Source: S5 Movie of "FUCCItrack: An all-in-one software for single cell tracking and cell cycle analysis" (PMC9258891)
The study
The authors present software that segments and tracks single cells carrying the two-colour FUCCI2 cell cycle reporter, to measure cell cycle timing, migration and shape in cultured human breast cancer cells.

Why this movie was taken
It illustrates single-cell tracking across a generation. The cells are probably MDA-MB-231 with FUCCI2 (MDA-FUCCI2); the caption does not name the line, and MCF7-FUCCI2 is also used in the paper. No treatment is stated. Nuclear red is mCherry-hCdt1 (G1); nuclear green is mVenus-hGeminin (S/G2/M); orange or yellow is overlap of both. Grey is presumably phase contrast. Left panel: "Parent cell"; right panels: "Daughter 1" (top) and "Daughter 2" (bottom), black until used. Circles (blue for parent, red for daughters) appear to mark the tracked cell. Widefield 2D imaging, 10x objective, one image every 30 min in the described experiments. Each panel prints its own clock, elapsed/total in hours; the daughter clocks probably restart, but this is not stated. Scale bars 50 µm.

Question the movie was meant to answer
How do the position, shape and reporter colours of one cell and its daughters change over time, and does the marker stay on the intended cell?

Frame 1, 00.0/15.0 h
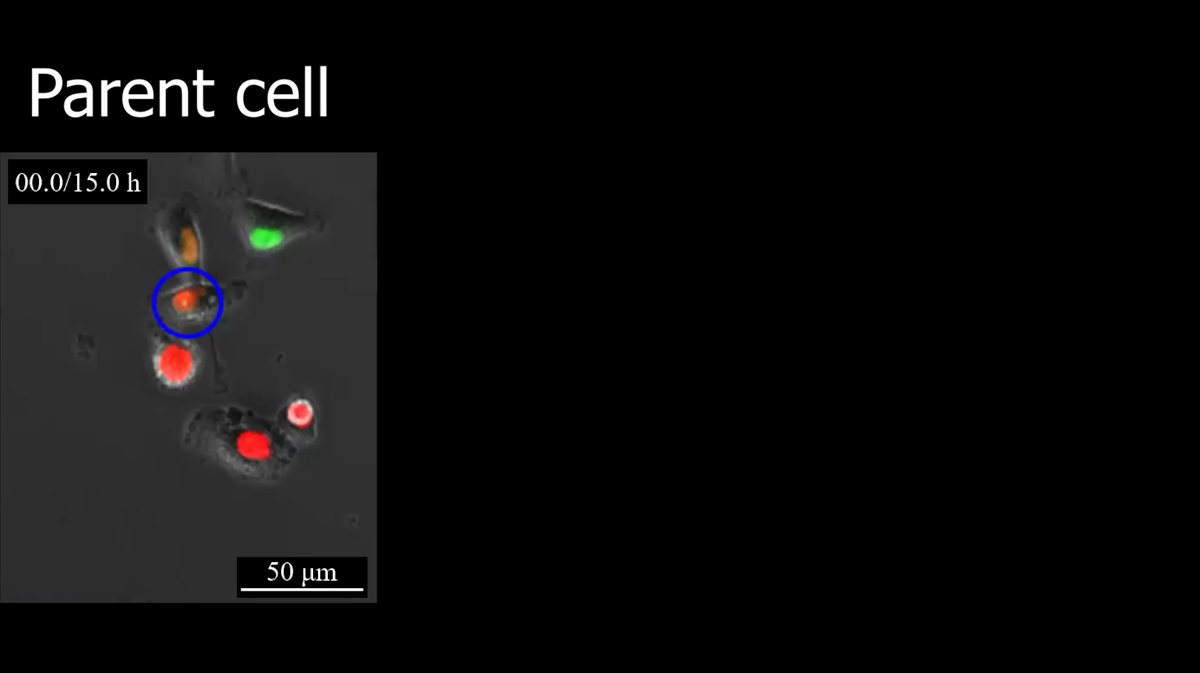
These human breast cancer cells, probably MDA-MB-231, carry two nuclear reporters whose levels follow the ubiquitin ligases that drive the cell cycle. From late mitosis through G1, APC/C-Cdh1 destroys the geminin fragment, so mCherry-hCdt1 builds up alone. At the G1/S transition APC/C-Cdh1 is switched off and mVenus-hGeminin accumulates, while SCF-Skp2 begins removing the Cdt1 fragment. The two therefore overlap briefly before hGeminin alone marks S, G2 and early mitosis. Following one cell through division into two daughters tests whether sisters repeat this sequence on the same schedule, and whether the tracker keeps hold of a moving, shape-changing cell.

The cells are unsynchronised, as expected for a cycling culture: one spread neighbour already carries hGeminin alone, another holds both reporters, and three hold mainly hCdt1. The tracked parent is small and compact, wedged between two neighbours, and its nucleus is dominated by hCdt1 with a slight hint of hGeminin. It is probably in late G1 or just entering S, though a single frame cannot show which way the signals are moving. Of the hCdt1 cells, one is well spread and two are rounded; the smallest, phase-bright one may be loosely attached or dying, since hCdt1 without hGeminin argues against a metaphase cell.

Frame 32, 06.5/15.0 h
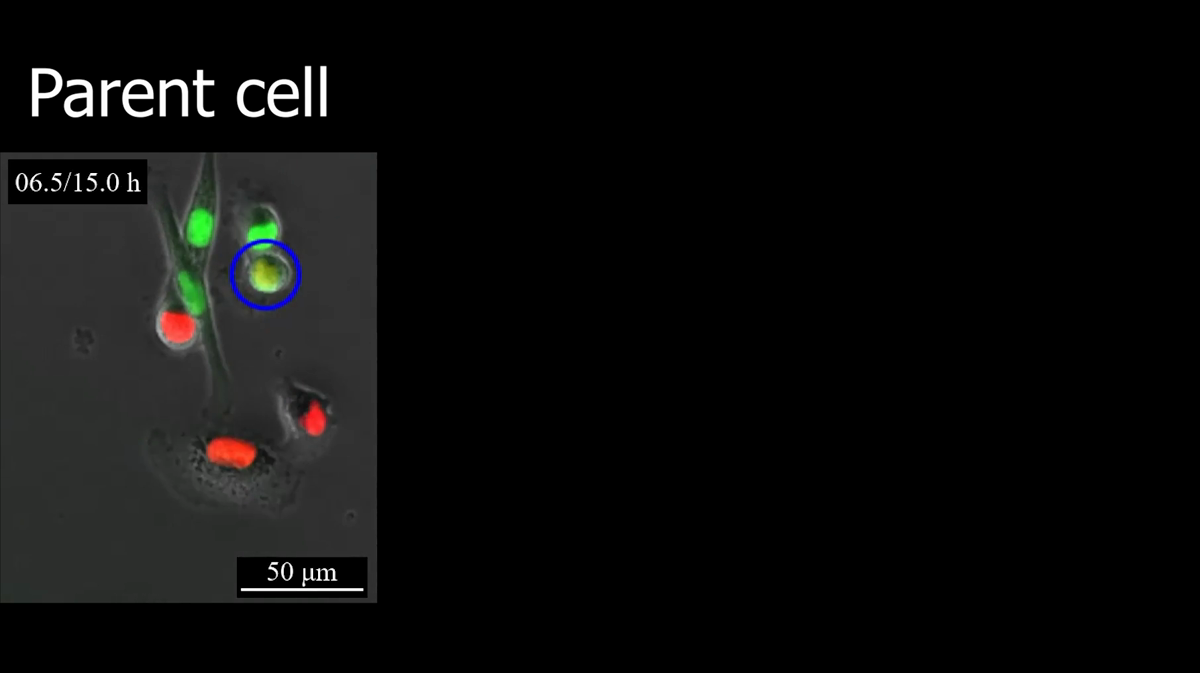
The parent cell has crossed from G1 into S phase: its nucleus passes gradually from mainly hCdt1 to balanced overlap near 4 to 5 h, then to hGeminin-dominated overlap by 6.5 h. This settles the direction left open earlier. APC/C-Cdh1 has probably switched off, letting hGeminin accumulate, while SCF-Skp2 slowly clears the older hCdt1. The neighbour that began with both reporters makes the same switch two to three and a half hours ahead and now carries essentially hGeminin alone, so the two cells are out of step.

The parent stays rounded while shuttling between neighbours. Its persistent hCdt1 argues against mitotic rounding, so weak adhesion is more likely. The smooth reporter change supports the marker having stayed on one cell despite close contacts. The neighbour ahead of it stretches into a long spindle, and another hGeminin-positive cell migrates in beside it from about 3.5 h.

Two of the three hCdt1 cells remain in G1. The large spread one starts adding a trace of hGeminin at about 5 h, so it is probably just entering S. The small phase-bright cell loses its halo and spreads, which weakens the earlier suggestion that it was dying, although its irregular, briefly lobed nucleus is unexplained.

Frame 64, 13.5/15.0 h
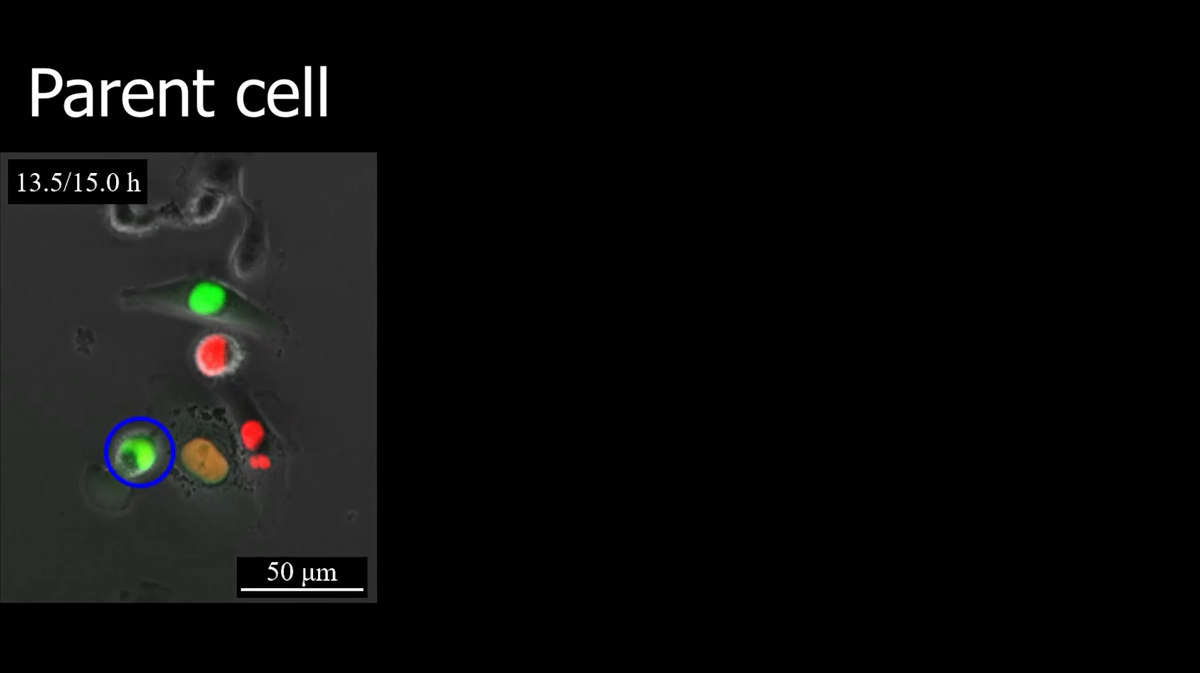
The parent cell has cleared most of its remaining hCdt1 and is strongly dominated by hGeminin, with only a faint hCdt1 residue, placing it in later S or G2. Clearance is gradual: hGeminin rises from about 60% of the combined signal at 6.5 h to about 80% at 13.5 h. The cell stays rounded as it moves down beside the large spread cell. Its hGeminin remains confined to a notched nucleus, perhaps indented by a vacuole, so the nuclear envelope is probably intact and mitosis has not begun.

The neighbour that carried hGeminin alone from the start shows what comes next: at 11 h its hGeminin fills the whole cell, consistent with envelope breakdown, and by 11.5 h it is a sphere. By 12 h there are two unlabelled cells in its place, probably daughters whose hGeminin APC/C has destroyed before hCdt1 accumulates.

The spindle-shaped neighbour that led the parent into S probably follows. It vanishes between 12 and 12.5 h, just as an hGeminin-filled sphere appears about 65 µm away near the end of its tail; the sphere elongates at 13 h and is gone by 13.5 h. A spindle cell in another movie of this study recoils about 70 µm as it rounds for mitosis, so the distance is plausible, though a newcomer cannot be excluded.

The spread hCdt1 cell keeps gaining hGeminin as it moves through early S. The small hCdt1 cell's lobing, earlier called brief, persists as separate nuclear pieces; because the cell still spreads, an earlier faulty mitosis seems likelier than apoptosis.

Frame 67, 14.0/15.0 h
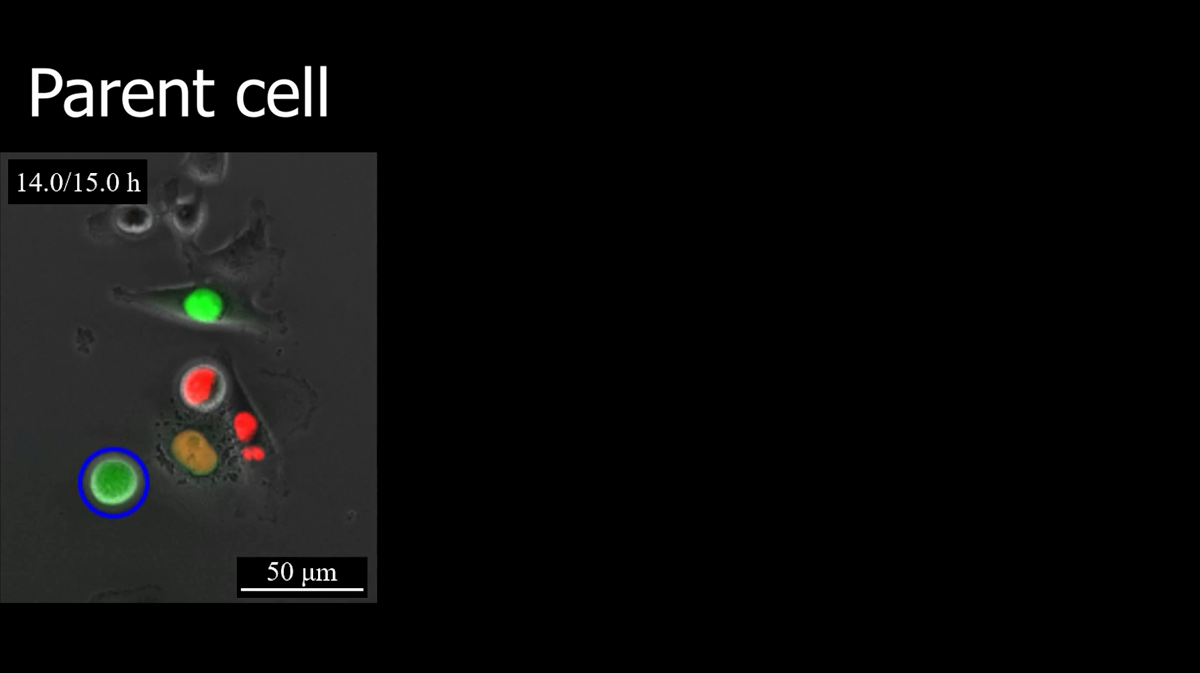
The parent cell has entered mitosis. Within one 30-min interval its hGeminin changes from a bright, notched nucleus to a dimmer, even signal filling the whole cell, so the nuclear envelope has probably broken down after Cdk1-cyclin B activation. The dimming is dilution: the signal summed over the cell does not fall, because the same protein now fills a larger volume. APC/C has therefore not yet begun to clear hGeminin, suggesting prometaphase or metaphase, although chromosomes are unlabelled.

The already rounded cell becomes a smooth sphere. The pale protrusion beside it disappears as the cell body shifts to that side, away from the spread cell, perhaps by retraction, with cortical actomyosin tension smoothing the surface.

The neighbour that carried hGeminin alone at the start reached this state at 11 h, as expected for a cell already in S or G2 when the movie began. If the sphere seen at 12.5 h was the cell that led the parent into S by two to three and a half hours, that lead has shrunk to about 1.5 h. The nearby rounded hCdt1 cell keeps its signal confined to the nucleus, showing that rounding alone does not indicate mitosis here. The spread cell still carries both reporters.

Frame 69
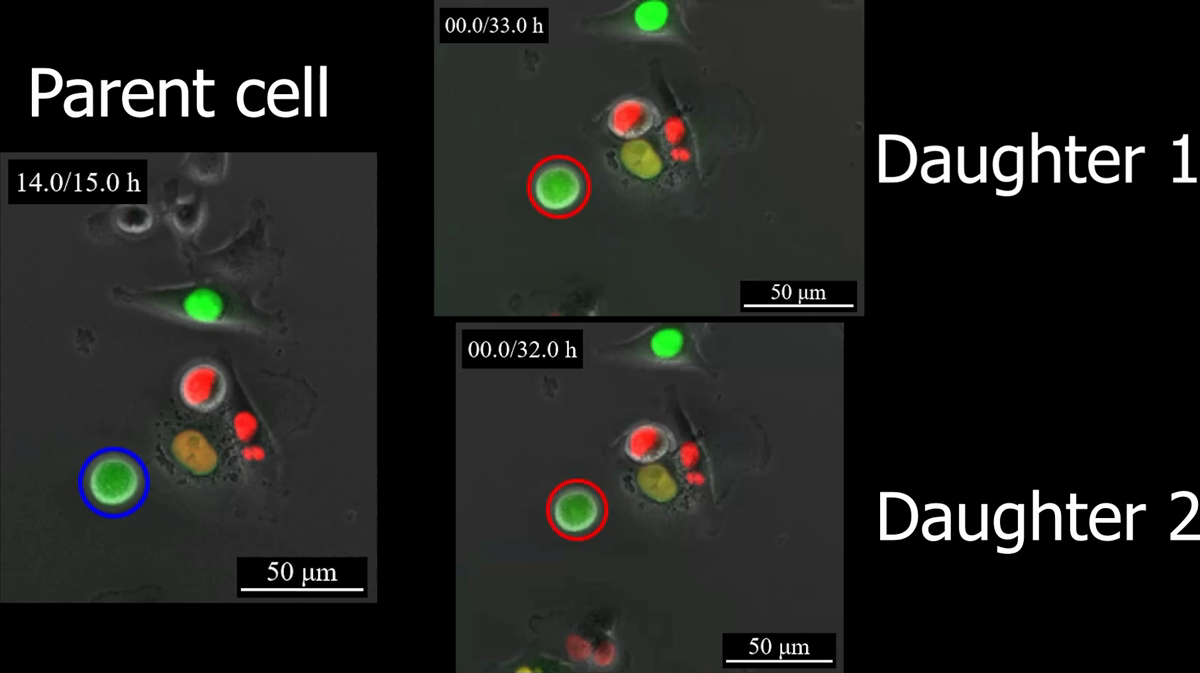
The parent cell is still in mitosis and has not divided: both daughter panels open on the same single round cell, with hGeminin throughout the cell body and no furrow. The two tracks therefore share a starting cell, and their zero is not the moment of cytokinesis.

The parent clock stays at 14.0 h, but the daughter views are probably one or two intervals later, because the neighbours have changed. The rounded hCdt1 cell has become oval and put out a thin membrane fringe, as if starting to spread, and the parent lies slightly farther from the large spread cell. That cell also looks more hGeminin-weighted, but the reporter balance differs even between the two daughter views of the same moment, so much of this apparent step comes from display scaling and cannot be read as progress through S.

If so, the parent has kept its hGeminin for at least another half hour, probably because the spindle checkpoint is still restraining APC/C-Cdc20. The 33 h and 32 h totals are track lengths, not yet cycle times.

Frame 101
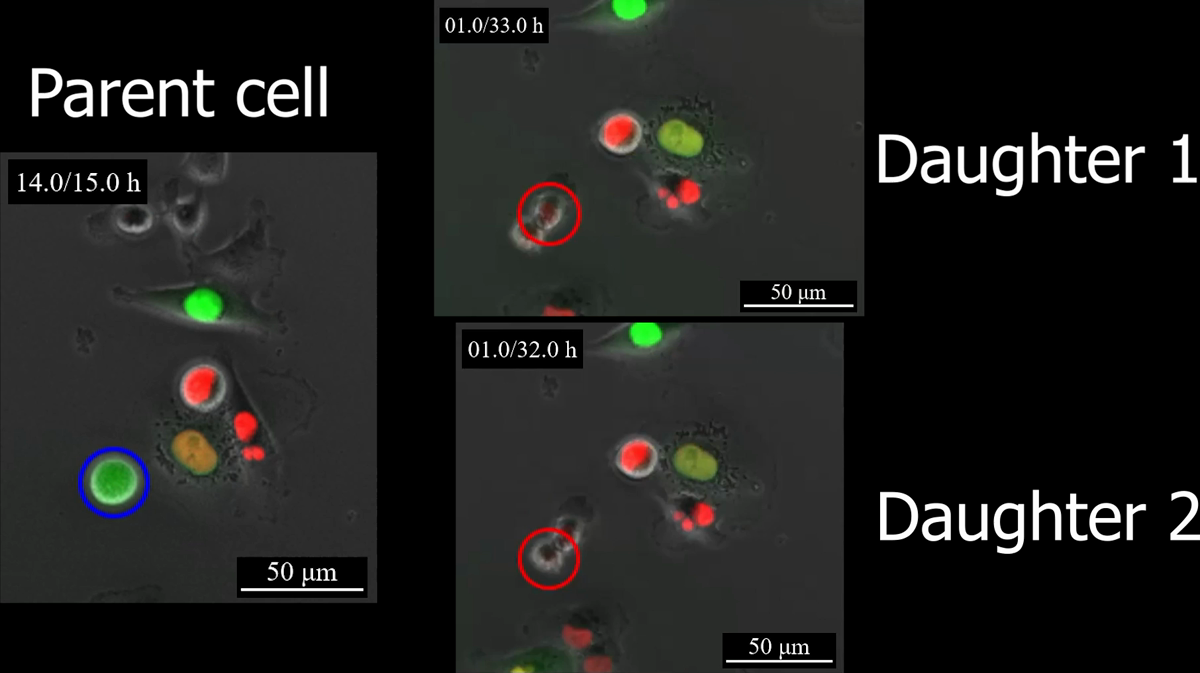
The parent cell has divided. Between 0 and 0.5 h on the daughter clocks, the single hGeminin-filled sphere is replaced by two ragged, joined cells; by 1.0 h they have drawn together as a compact touching pair, and each daughter track circles a different member. hGeminin has dropped to background in both within that first half hour, so the checkpoint has probably been satisfied and APC/C-Cdc20, then APC/C-Cdh1, has destroyed it. Anaphase and furrowing fell between frames, and final abscission cannot be judged.

Both daughters already show a faint hCdt1 signal by 0.5 h, consistent with early G1: APC/C-Cdh1 also restrains Skp2 (PMC2635356), letting the Cdt1 fragment build up. Their outlines are rough, with a thin dark extension from Daughter 1, suggesting that the mitotic cortex is relaxing and the cells are beginning to re-attach.

The rounded hCdt1 cell has lost its fringe, so its apparent spreading was not sustained. The S-phase spread cell moves beside it and still carries both reporters. The cell with separate hCdt1-positive nuclear pieces also migrates, supporting its viability.

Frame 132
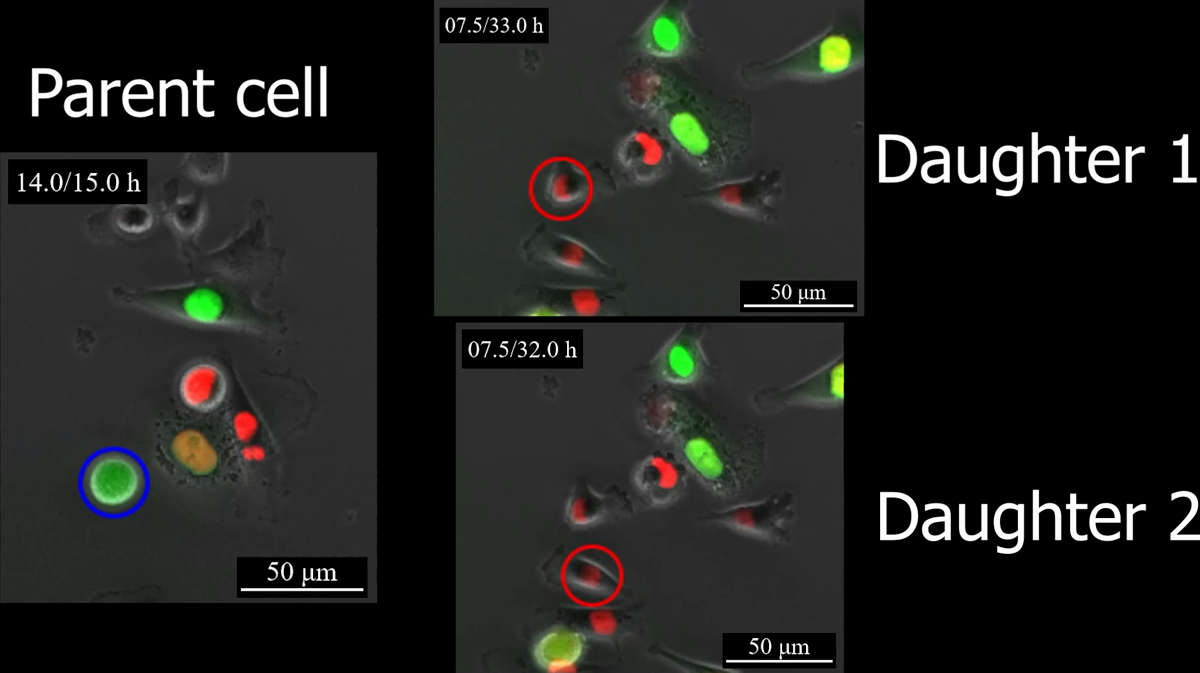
Both daughters are in G1 and re-attaching: hCdt1 becomes a clear nuclear signal in each while hGeminin stays at background, as expected if APC/C-Cdh1 remains active. Their recovery is not steady. The sisters pile into one compact, phase-bright body at 2 h and again at 3 h, lying side by side at 2.5 and 3.5 h; hCdt1 looks brighter only when they are piled up, so that reflects stacked nuclei. They begin to part at 4 h, are separate by 5.5 h and then flatten, with Daughter 2 becoming more elongated than Daughter 1. Both tracks circle the same cluster while the sisters overlap, so a swap of identities cannot be excluded.

The large spread cell loses most of its hCdt1 and is hGeminin-dominated by about 5.5 h, having moved deeper into S or G2, though a residue persists. Its mixed signal at 3.5 to 4.5 h probably comes from the rounded hCdt1 cell lying over it. That cell apparently then fades into a dim, granular hCdt1 patch, which suggests damage or death more than S entry. The cell with nuclear pieces rounds up around a crescent-shaped nucleus, perhaps pushed aside by a vacuole.

A neighbour below Daughter 2 enters mitosis at 6.5 to 7 h, its hGeminin filling a rounded cell, and by 8 h only hCdt1 cells remain there.

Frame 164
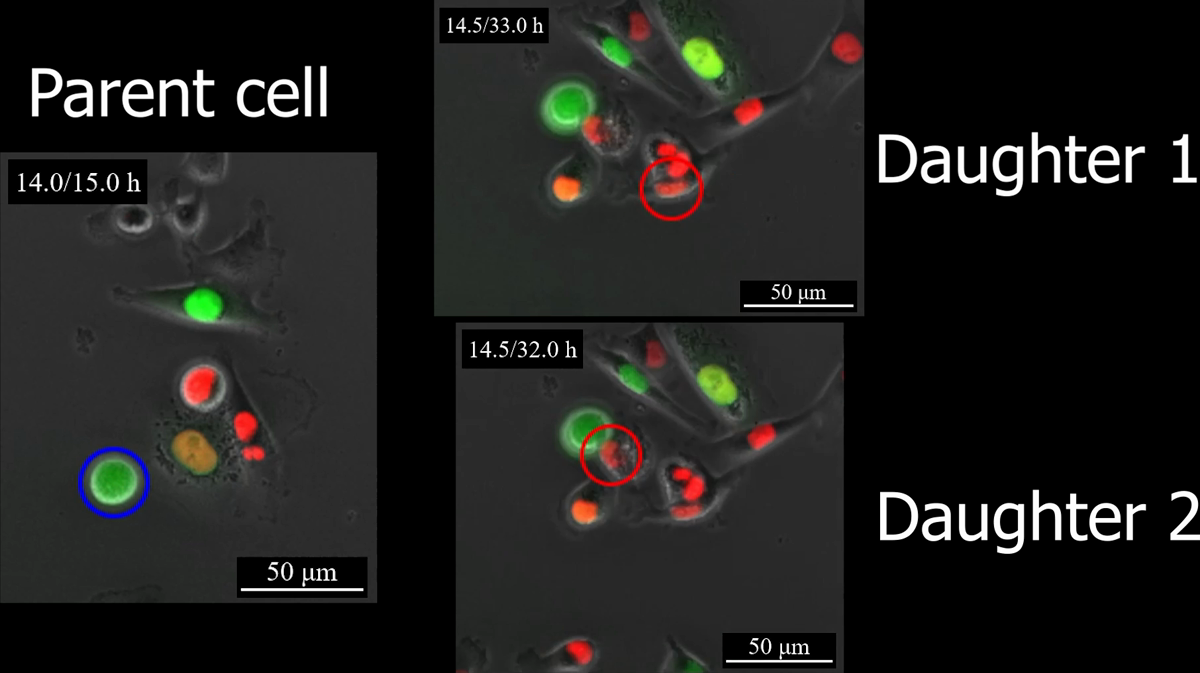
Both daughters are still in G1 about 14 h after they first appeared as a pair: hCdt1 strengthens in each nucleus while hGeminin stays at background, so APC/C-Cdh1 has probably not been switched off. Their behaviour differs more than their cycle state. Daughter 1 migrates to the cell with nuclear pieces and presses along it, flattening its own nucleus. Daughter 2 stretches out around 11 to 13 h, then moves up against a granular body and a round hGeminin-filled cell. Its identity is a little less secure in that crowd, but it holds hCdt1 alone, while the one migrating cell that comes close already carries both reporters.

The granular body, apparently the faded hCdt1 cell, never recovers, which supports death. The crescent nucleus resolves into pieces again. The large spread cell's hCdt1 share has begun to rise again by 14 h, the opposite of normal progress through S and G2.

Nearby cells keep cycling, not all normally. One hGeminin cell rounds up at 8 h with signal throughout and is probably the same sphere that Daughter 2 meets at 14 to 14.5 h, suggesting a mitosis prolonged beyond six hours. Another rounds by 10 h with some hCdt1 remaining, and two hCdt1 cells, probably its daughters, replace it by 12 h.

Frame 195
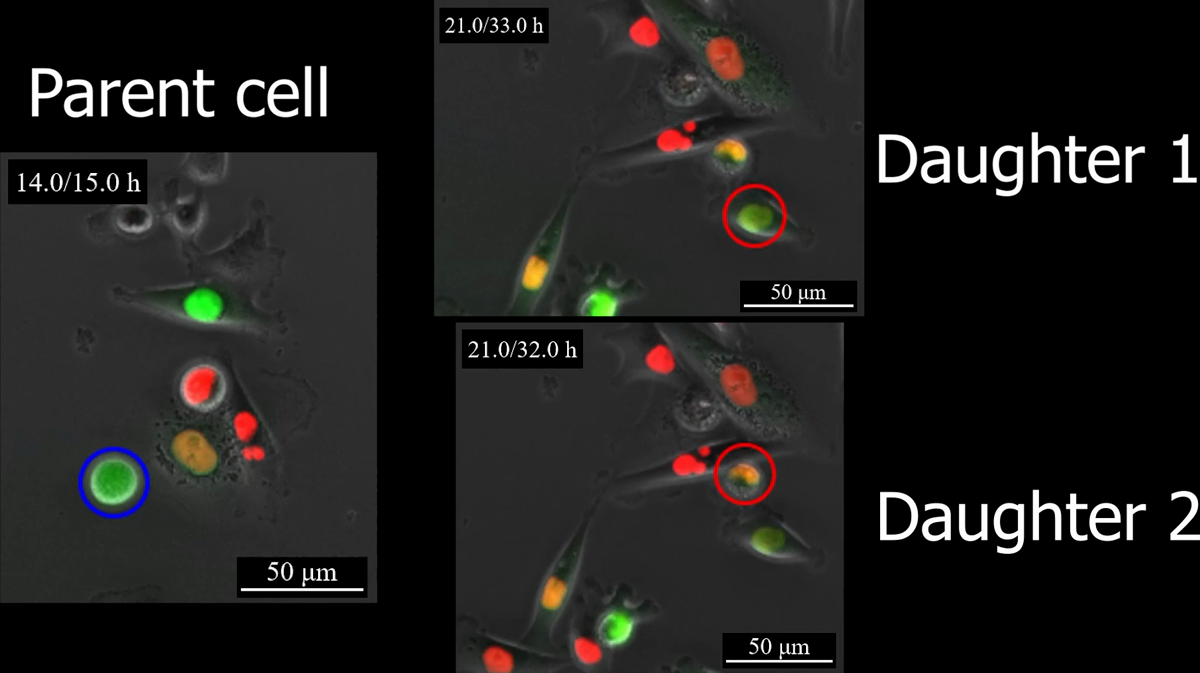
Both daughters have now crossed from G1 into S, but not together. Daughter 1 begins adding hGeminin to its hCdt1 by about 15 h, leaves the cluster, and is hGeminin-dominated by 21 h. Daughter 2 keeps mainly hCdt1, adds hGeminin from about 18.5 h and still carries strong overlap of both. Sisters from one division therefore probably differ by roughly 3.5 h in G1 length, with APC/C-Cdh1 switching off at different times. Daughter 2's crescent nucleus and gradual reporter change support its identity, though it crosses a crowded cluster.

The large spread cell runs in reverse: from 14.5 to 21 h its hGeminin falls steadily from about 65% to 15% of the combined signal as hCdt1 rises, without visible rounding or division and with one large nucleus. Daughter 1 changes the other way in the same views, so display scaling cannot explain it. This suggests a return to a G1-like state without mitosis, perhaps through early APC/C-Cdh1 activation; in other human cells, G2 damage can cause such a collapse to tetraploid G1 (PMC12316910), but damage is not shown here.

The long-rounded hGeminin cell loses its signal between 16.5 and 17 h, after about 8.5 h as a sphere. Unlabelled, phase-bright bodies are left there and none gains hCdt1, unlike the parent's daughters within half an hour of division, so death or failed exit seems likelier than a normal division. The cell with nuclear pieces stretches out, still hCdt1-positive.

